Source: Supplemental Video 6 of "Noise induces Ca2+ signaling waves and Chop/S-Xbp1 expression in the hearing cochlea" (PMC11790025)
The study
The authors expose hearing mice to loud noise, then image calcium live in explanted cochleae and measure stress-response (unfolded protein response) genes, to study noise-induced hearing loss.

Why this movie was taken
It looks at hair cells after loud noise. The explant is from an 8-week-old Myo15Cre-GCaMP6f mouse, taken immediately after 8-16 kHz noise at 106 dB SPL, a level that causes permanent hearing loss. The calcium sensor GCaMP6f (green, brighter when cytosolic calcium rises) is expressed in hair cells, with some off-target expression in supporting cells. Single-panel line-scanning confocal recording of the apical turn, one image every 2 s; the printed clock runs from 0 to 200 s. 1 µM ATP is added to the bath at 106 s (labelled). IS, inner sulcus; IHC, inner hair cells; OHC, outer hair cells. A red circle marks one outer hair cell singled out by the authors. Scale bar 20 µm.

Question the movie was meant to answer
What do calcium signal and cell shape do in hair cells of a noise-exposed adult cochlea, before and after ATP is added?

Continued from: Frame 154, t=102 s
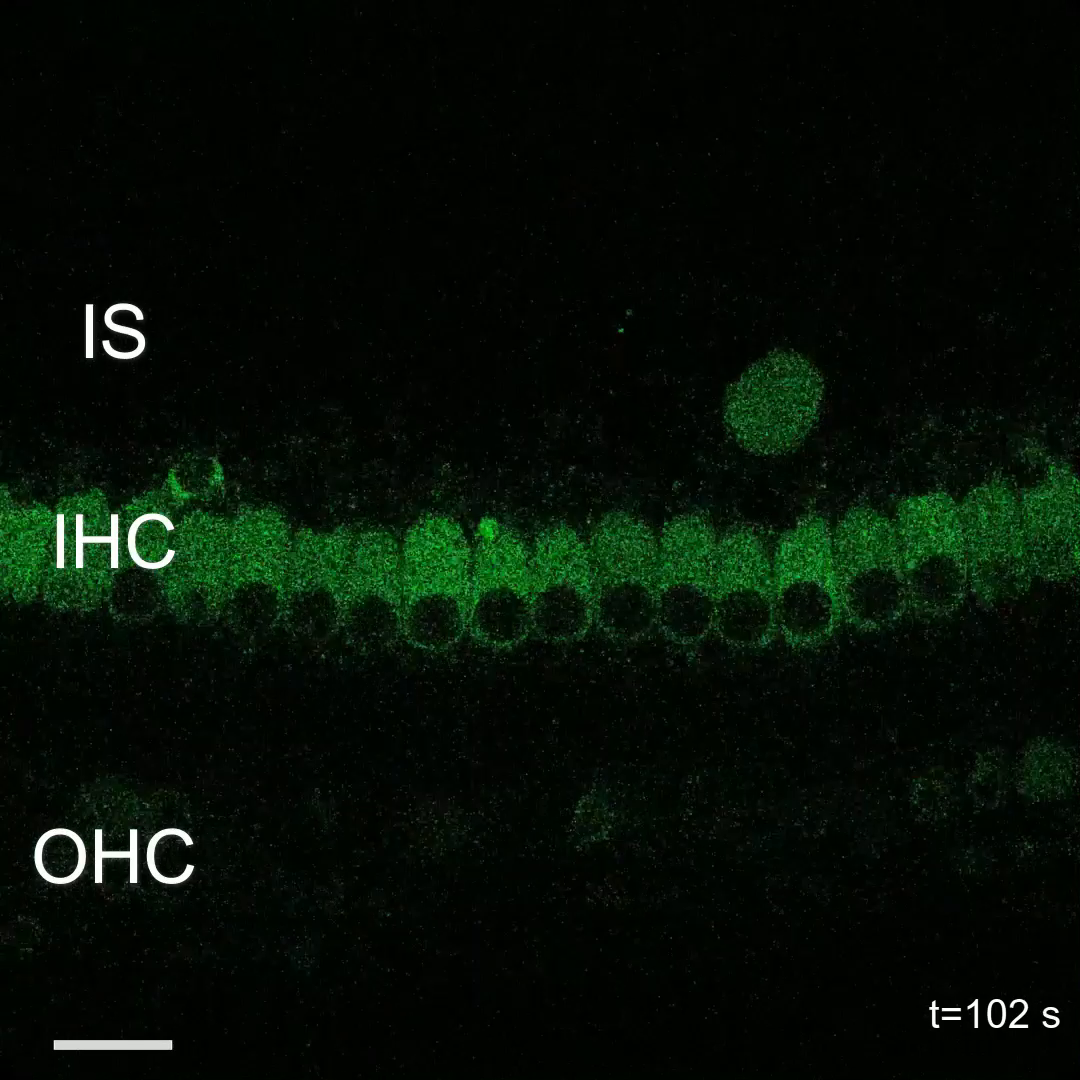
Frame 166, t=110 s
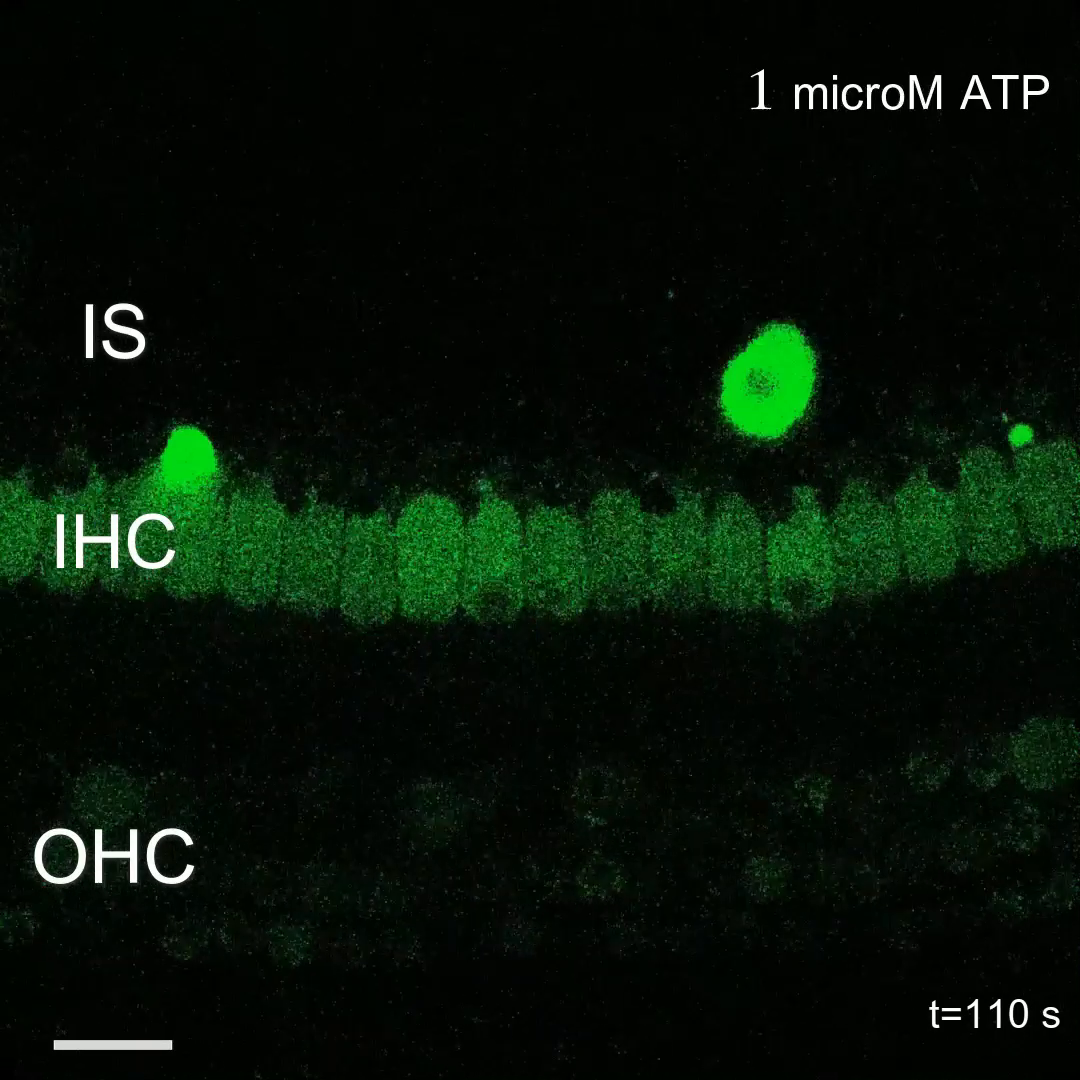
Supporting-type cells on the inner sulcus side answer first, with steep cytosolic calcium rises, while the inner hair cells stay quiet. A cell bordering the inner hair cells, probably an inner phalangeal or border cell, was only a thin labelled rim at 104 s; its GCaMP6f reaches saturation by 106 s, when ATP is labelled. The rounded inner sulcus cell stays dim through 108 s, then saturates within 2 s. It is therefore alive, with working calcium signalling.

At 1 µM, ATP probably acts through sensitive P2Y receptors, which generate IP3 and release calcium from the ER; in supporting cells of aged mice the response depends on ER stores and is half-maximal below 0.1 µM (PMC10952729). P2X entry is also possible. The stagger could reflect ATP arrival or differing latencies. A small body farther along the row brightens from 104 s, before the label, so sectioning or earlier mechanical ATP release may contribute there.

Inner hair cells show no rise; their nuclei fade as the focus shifts. More outer hair cells appear faintly across several rows, probably for the same reason. One in a middle row nearly doubles, but it starts before the ATP label and follows the focus shift, so it is not evidence of an ATP response.

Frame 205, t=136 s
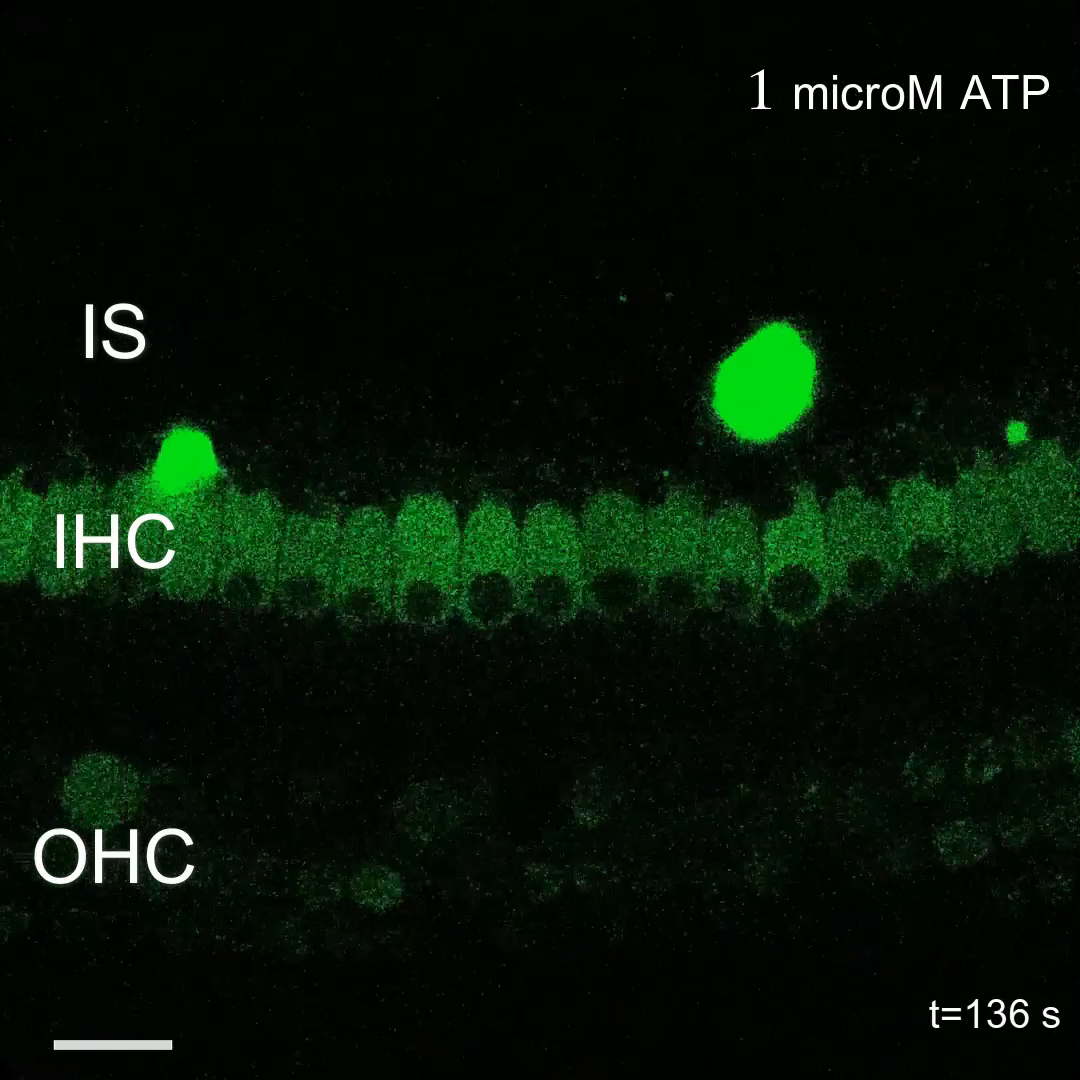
The two labelled supporting-type cells hold their calcium high for at least 26 s after ATP. GCaMP6f stays saturated in both, and the darker centre of the inner sulcus cell fills by 114 s, through residual nuclear sensor or out-of-focus glow. In supporting cells of aged mice, 1 µM ATP likewise gives a peak and then a plateau (PMC10952729). Store-operated or P2X entry may help sustain it, though saturation hides partial decline or oscillation. Their slightly broader profiles could be swelling or glare. A wave through unlabelled neighbours would be invisible.

The inner hair cells still show no calcium rise. Their nuclei are gone by about 112 s and return by 132 s as focus drifts.

Several outer hair cells change separately. One in a middle row peaks near 120 s and fades by 132 s, closely following the drift. Another, farther along that row, climbs to nearly three times its 110 s level and keeps rising after the nuclei return, while the cell beside it stays nearly flat; this is a better candidate for a slow calcium rise. One rounded outer hair cell stays about 13–14 µm wide and nearly doubles in brightness, so it is truly enlarged and may also be raising its calcium. A broad cell at the opposite end fades between 116 and 126 s without flashing, so resectioning is likelier than rupture.

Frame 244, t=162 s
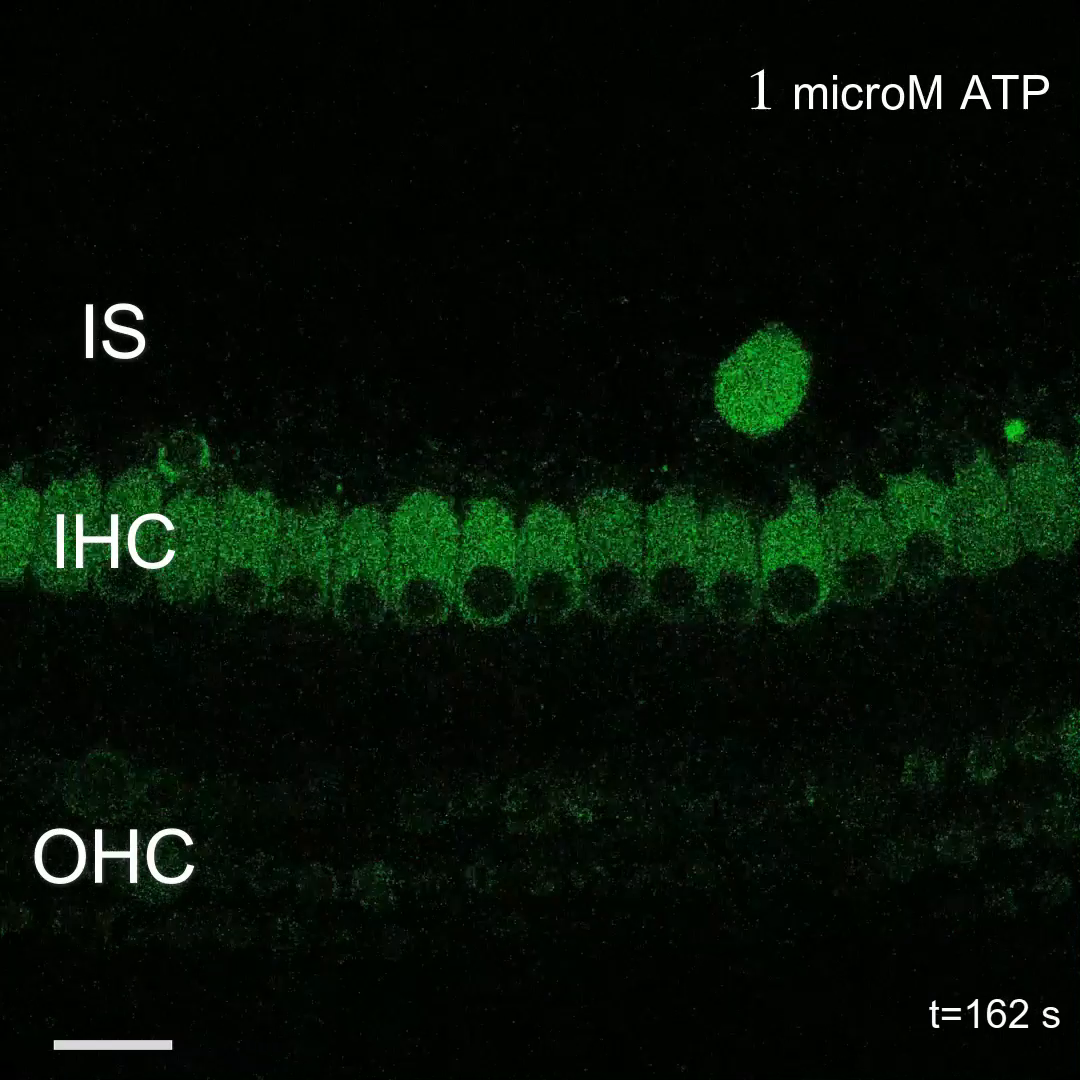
The two supporting-type cells now clear their calcium while ATP is still labelled as present. The cell bordering the inner hair cells responded first and leaves saturation first, around 148 s, dimming to a thin rim around a dark nucleus by 162 s. The inner sulcus cell follows between 152 and 156 s and is still well above its pre-ATP level. Each spent roughly 40–45 s saturated, so the calcium rise is reversible rather than terminal overload. Calcium pumps (SERCA into the ER, PMCA out of the cell) probably now outpace release and entry, as receptors desensitise, ER stores run down or surface enzymes degrade ATP. Both profiles narrow slightly as they dim, so the broadening I noted at 136 s was probably glare rather than swelling.

One middle-row outer hair cell, already brightening at 136 s, peaks near 144 s and falls back to about half by 154 s, while its neighbour stays dim. Focus at the inner hair cells is nearly steady over these seconds, so this is probably a slow calcium transient, though a small local shift in depth is not excluded. The broad outer hair cell stays bright until 140 s, then fades to a faint ring around a darker centre without flashing or clearly narrowing, through falling calcium or resectioning.

The inner hair cells still show no transient.

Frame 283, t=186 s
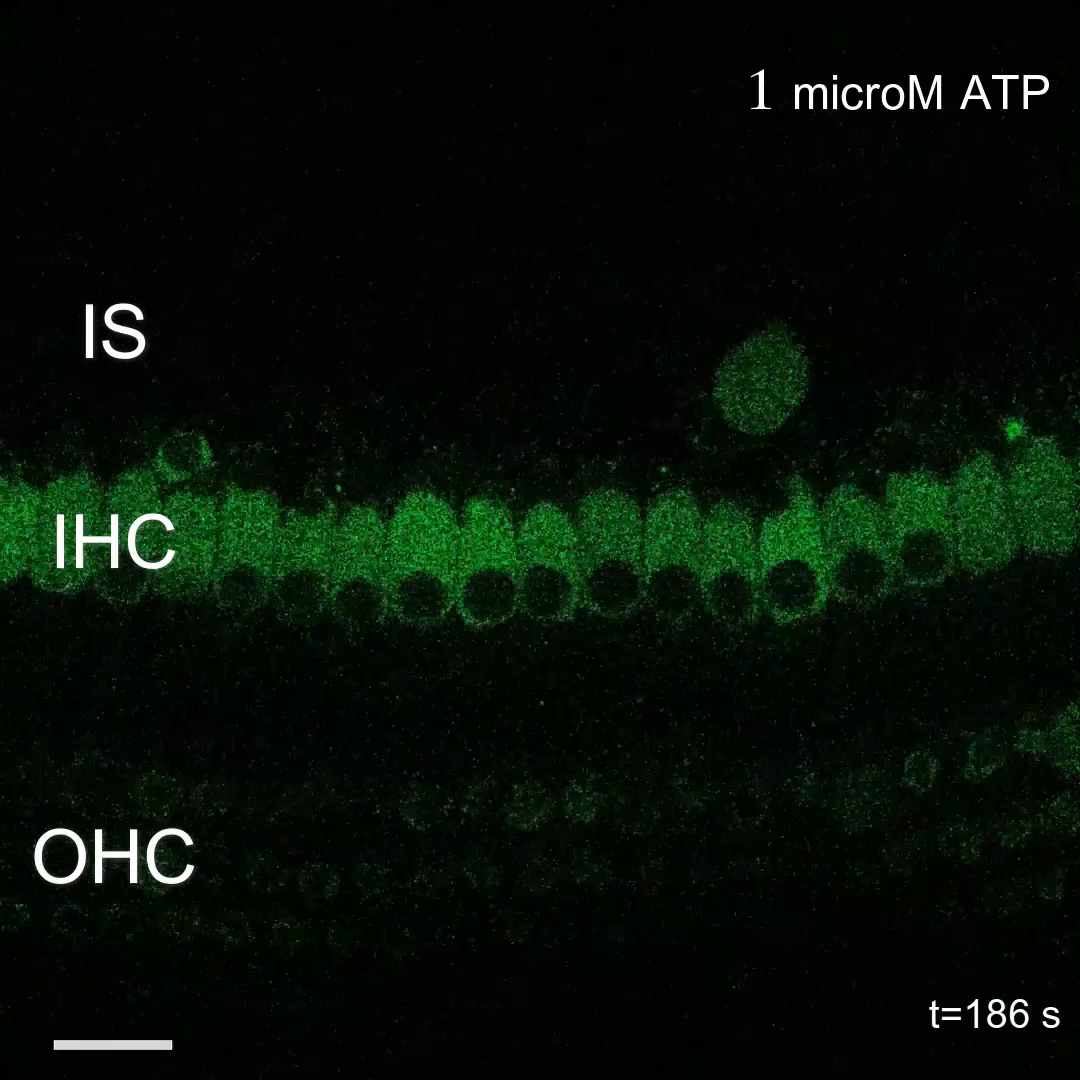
The inner sulcus cell finishes clearing its calcium, with ATP still labelled as present. Its GCaMP6f signal falls smoothly from 162 s without a second peak and is back at its pre-ATP level by about 182 s, while its outline stays about 16 µm wide. A constant size argues against dilution by swelling, and the decline continues through the focus drift, so pumps outpacing release and entry remain the best explanation. The cell bordering the inner hair cells stays a thin rim around its nucleus; neither cell oscillates, as repeated IP3-driven release might produce.

The inner hair cells show no calcium transient or shape change 80 s after ATP. Their nuclei blur near 170 and 182 s and sharpen between, while the small body beside the row does roughly the opposite, so its flicker is probably depth rather than calcium pulses.

The broad, faint outer hair cell disappears by about 170 s without flashing. Other outer hair cells appear as small profiles, some ringed around dark nuclei, so the section has shifted and loss of that cell is unproven.

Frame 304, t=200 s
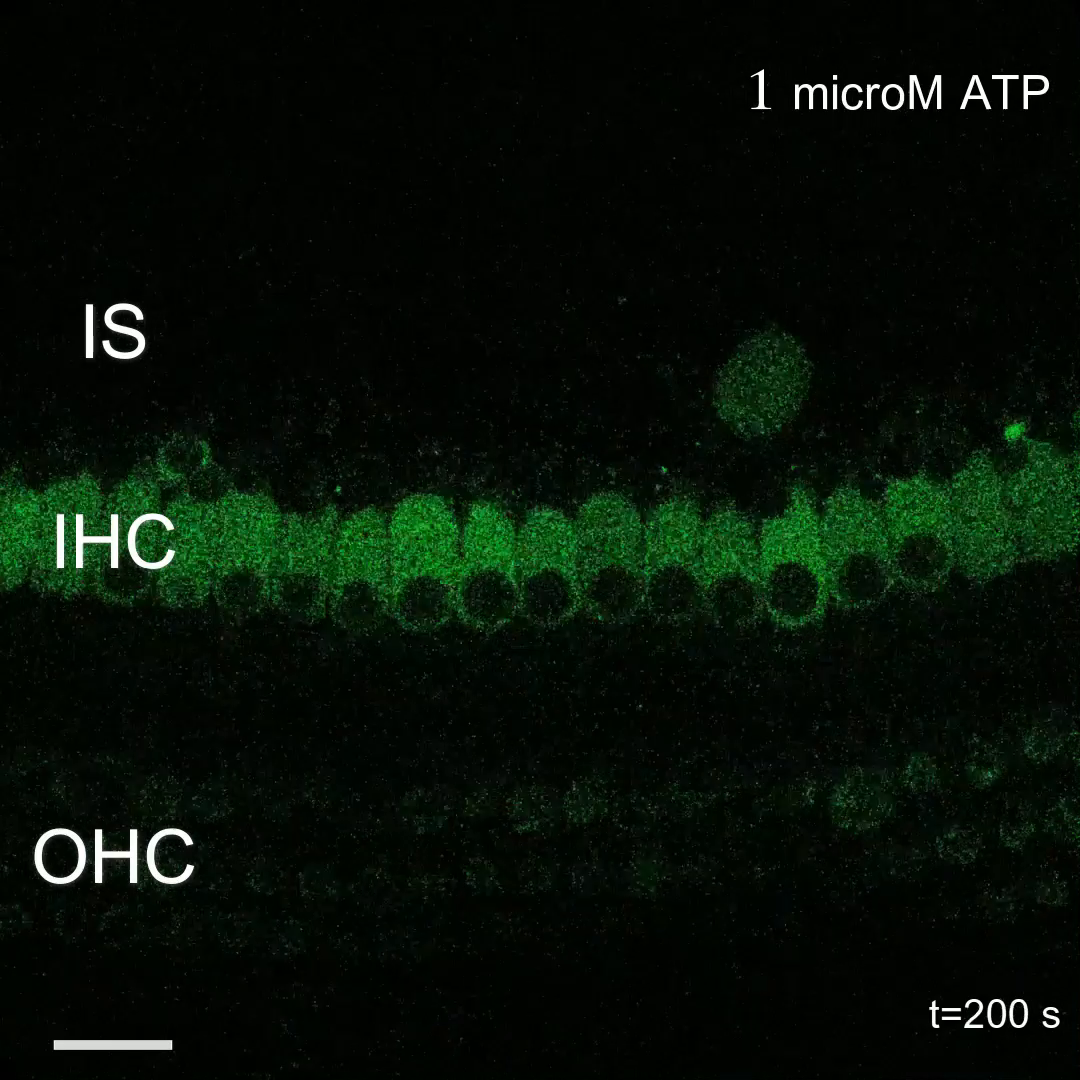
The inner sulcus cell no longer shows an ATP response nearly 100 s after ATP was added. Its GCaMP6f signal ends about a quarter below its level just before ATP, with no second peak and an outline still about 16 µm wide. It had dimmed slowly before ATP too, so bleaching, depth or slightly lower resting calcium could explain the final level; swelling cannot.

A broad outer hair cell, about 11 µm across, gradually becomes clearer between about 186 and 198 s. It lies at the opposite end of the row from the broad cell lost near 170 s, so it is a different cell, and the fate of the earlier one stays open. Neighbouring outer hair cells, about 6 µm wide, change from rings around nuclei to more evenly filled profiles over the same seconds, so depth can explain much of its brightening, though a slow calcium rise could add to it. Its breadth again suggests swelling. A smaller cell in a middle row brightens near 196 s and dims again by 200 s.

The inner hair cells end with their row, shape and calcium baseline intact. Within this recording, 1 µM ATP clearly raises calcium only in supporting-type cells.

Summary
Inner hair cells convert sound into calcium-triggered glutamate release, outer hair cells amplify vibration, and supporting cells in other work use ATP signals to respond to stress. Here the inner hair cell row stays unbroken from 0 to 200 s, with no calcium transient before or after ATP.

Individual outer hair cells are restless. The circled cell brightens about threefold between about 10 and 44 s, stays bright to about 72 s while reaching 14 µm wide, and shrinks to a small profile by 96 s. Others brighten at different times: one within a few seconds near 90 s, and one slowly to a peak at 144 s while its neighbour stays dim. Several rounded cells measure 11–14 µm beside neighbours of 6–7 µm. Focus drift, and a tissue shift at 100–102 s, accompany many of these changes.

The clear ATP response is in two supporting-type cells. They saturate between 106 and 110 s, hold high calcium for 40–45 s, then return to their pre-ATP level by about 182 s, probably through calcium pumps.

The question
Mostly answered. For inner hair cells, calcium and shape stay steady before ATP (0, 78 s) and after 1 µM ATP (136, 200 s), within 2 s sampling. For outer hair cells, single cells probably show slow calcium rises lasting tens of seconds and at least one brief rise, both starting before ATP, so added ATP is not needed. Swollen-looking cells are present from the first frame and also do not depend on ATP. The slow rises are likely rather than proven, because a drifting, tilted section could also brighten and widen a rounded cell. The movie does not show when cells enlarged, or whether any burst.

In the companion recording of an unexposed 8-week explant, outer hair cells are evenly dim rings, mostly 6–8 µm wide, and none brightens alone before ATP; inner hair cells are also quiet. This links restless, swollen outer hair cells to noise, but one explant sectioned at a different level is weak proof. Inner hair cell quiet is therefore not specific to noise.

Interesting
1. Brightening moves cell to cell along the first outer hair cell row over about 65 µm in the first minute, roughly 1 µm/s. It may be a slow damage signal, or a tilted plane drifting through the row; my confidence in a true wave is low. Test with fast volumetric imaging and a calcium-insensitive label in the same cells.

2. Supporting-type cells respond strongly to 1 µM ATP while inner hair cells do not. I am confident of the difference, but not of the receptor. In other work, 100 µM ATP evokes P2X-dependent calcium transients in mature outer hair cells (PMC13238953), so the dose here may be too low for them. Test with P2Y or P2X blockers, calcium-free bath and an ATP dose series.

3. Outer hair cells differ about twofold in width within one region, and some enlarged cells are also the bright ones. Membrane or ion-pump damage could admit calcium and water together. I am moderately sure that some are enlarged, and unsure why. Test with a membrane label, a membrane-impermeant dye, and unexposed littermates.

